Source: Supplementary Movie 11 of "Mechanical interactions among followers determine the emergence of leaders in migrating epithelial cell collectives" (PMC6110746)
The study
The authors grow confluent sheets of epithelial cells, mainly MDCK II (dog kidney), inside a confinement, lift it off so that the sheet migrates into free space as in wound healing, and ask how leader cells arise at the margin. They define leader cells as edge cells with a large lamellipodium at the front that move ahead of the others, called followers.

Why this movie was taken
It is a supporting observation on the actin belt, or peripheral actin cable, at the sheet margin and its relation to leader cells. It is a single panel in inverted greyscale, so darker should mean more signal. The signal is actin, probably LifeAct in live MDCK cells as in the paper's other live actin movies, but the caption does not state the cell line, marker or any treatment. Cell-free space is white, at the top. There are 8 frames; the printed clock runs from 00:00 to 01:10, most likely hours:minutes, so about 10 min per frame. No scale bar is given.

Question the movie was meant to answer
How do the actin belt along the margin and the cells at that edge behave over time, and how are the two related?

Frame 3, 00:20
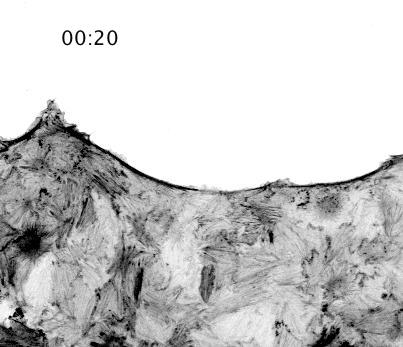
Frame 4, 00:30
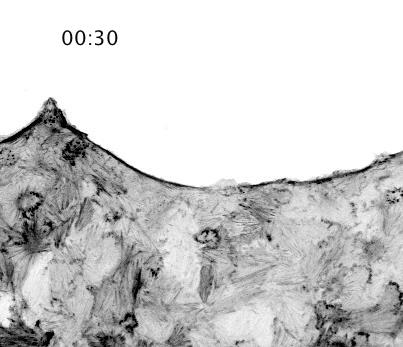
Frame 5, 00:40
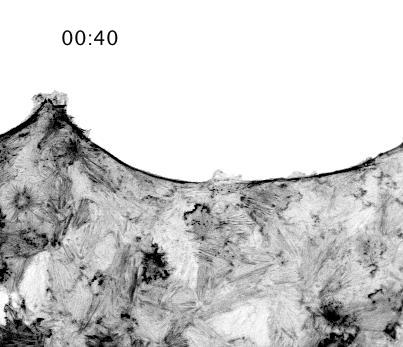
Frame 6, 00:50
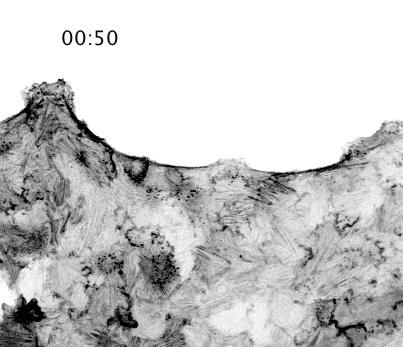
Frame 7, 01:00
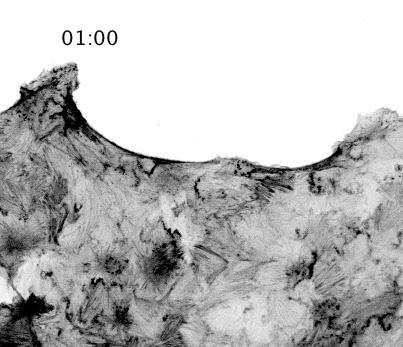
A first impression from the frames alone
Belt opens or loosens at several separate sites in the same ten-minute interval, together with a margin-wide surge. Seen: between 00:40 and 00:50 the cables at the leader apex part, the smooth bay-side cable becomes clumpy and kinked with actin lines running inward, the break at the thin stretch becomes wider than before, and dense belt at the far end gives way to a lamellipodium, all while the margin advances. By 01:00 the bay-side cable is smooth again. The notes treat these as local events. Their coincidence over many cell widths suggests the belt may act as one mechanical unit that slackens and re-tightens. Known: supracellular actomyosin cables can transmit tension across cells. Inference: a drop in tension at one site could have released protrusion elsewhere, or a shared protrusive burst could have folded the belt. One coincidence in eight frames could be chance.

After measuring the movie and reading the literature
Sheet edge surges; belt opens in places
In one ten-minute step of a single film the edge of a migrating cell sheet moved forward along its length and its actin belt weakened most at three of four places, but some weakening was already present, one place never recovered, and nothing in the film measures whether the belt slackened as one unit.

The test that matters, whether tension falls along the whole belt or spreads between sites, cannot be run on this film: eight frames, ten minutes apart, actin only, with many belt pixels saturated. What follows is about coincidence in one margin.

The coincidence is partly real. In frames 5-6 the edge advanced 13.4 px on average, with 11 of 13 stretches faster than their own median. Debris drift accounts for at most 3.8 px. Deep tissue also moved most, so the event is not confined to the belt. In that one interval of seven, weak belt increased at three of four sites: bay 56 to 70 px, far end 11 to 47, apex 7 to 25. The flank gained inward dark structures and became a little rougher than in the frames either side, but its edge stayed largely dark.

The one-unit story does not follow. The bay gap is present from the first frame; the far end is already weakening at 00:40 and never recovers; the apex already carries lamellipodium in frames 3-5. Some of the scored loss may be belt left behind a wide lamellipodium rather than broken.

Several results count the other way. The belt fraction dips from 0.70 to 0.52 and partly returns to 0.61, and bay and flank partly recover. The earlier surge, 11.8 px in frames 2-3, shows little opening at one threshold, but at a looser one the bay gains 31 px and the apex 19 px of weak belt. Frame 2 is darker than its neighbours, so that comparison is uncertain in either direction. Surges and belt thinning may be linked; which drives which is untested.

Repeats: none of five other movies showed multi-site opening, but only Movie 8 is a partial test, by eye and at 20-minute steps.

The source paper describes this movie as showing belt breaking to be a consequence of, and not sufficient for, leader emergence, and reports transient cable breakage when followers pull (Fig. 5c). Its five main figures do not plot synchrony; supplementary figure pages were only keyword-searched. A review I opened says cables restrain protrusion in neighbours. What remains new is a single coincidence. I favour a broad surge with local belt remodelling (about 70%, inference) and give the single-unit slackening about 10%.

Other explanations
1. Belt slackens and re-tightens as one unit (about 10%). For: three sites and flank change in one interval; partial recovery of bay, flank and belt fraction; some opening at the looser threshold in surge 2-3. Against: far end never recovers; onsets precede frame 6; flank edge stays largely dark and outline roughness stays within the range of other frames; no far-end opening in 2-3.
2. A shared protrusive burst or tissue flow displaces the belt: a specific form of the favoured view, cause untested. For: interior and edge move together. Against: at threshold 0.5 surge 2-3 gives only +14 px in the bay and nothing at apex or far end.
3. Unequal frame interval (about 10%). For: whole field changes most in 2-3 and 5-6. Against: debris drift is steady across 2-3. Frames 5 and 6 have no visible speck, so 5-6 is untested.
4. Focus or display scaling (about 10%, mainly for the flank ring). Frames 2, 7 and 8 are darker, so the 2-3 and 6-7 belt comparisons are uncertain; medians of frames 5 and 6 are close (179, 175).
5. Chance coincidence: one event, cannot be excluded. Overlaps with the favoured view.

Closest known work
PMC6110746 (source, passages and Figs 1-5 opened): nearest. Same local cable breakage with transient or lasting lamellipodia. Left over as new: only the coincidence of several openings with a margin-wide surge, one event.
PMC5664975 (passages opened): review; cables couple leaders to neighbours and prevent adjacent protrusion. Nothing on simultaneous distant openings in the passages read.
PMC4510701, PMC12527913, PMC7810754 (not opened, abstracts only): crawling and cable coexist, edge shape matters, cables can be discontinuous.
PMC4915550 (not available). Reffay 2014 seen only as a citation. The literature check is therefore limited.

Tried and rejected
My first draft said surge 2-3 had little comparable opening; that holds at threshold 0.5 but not for bay and apex at 0.65, so it was withdrawn as decisive evidence. It also said the flank was no rougher; it is rougher than the adjacent frames though within the range of all frames. Whole-field registration as drift was rejected because tissue moves; debris used instead. Straightened profiles are distorted at the apex. Saturated intensity as tension was rejected. Synchrony tests are exploratory (7 and 12 intervals).

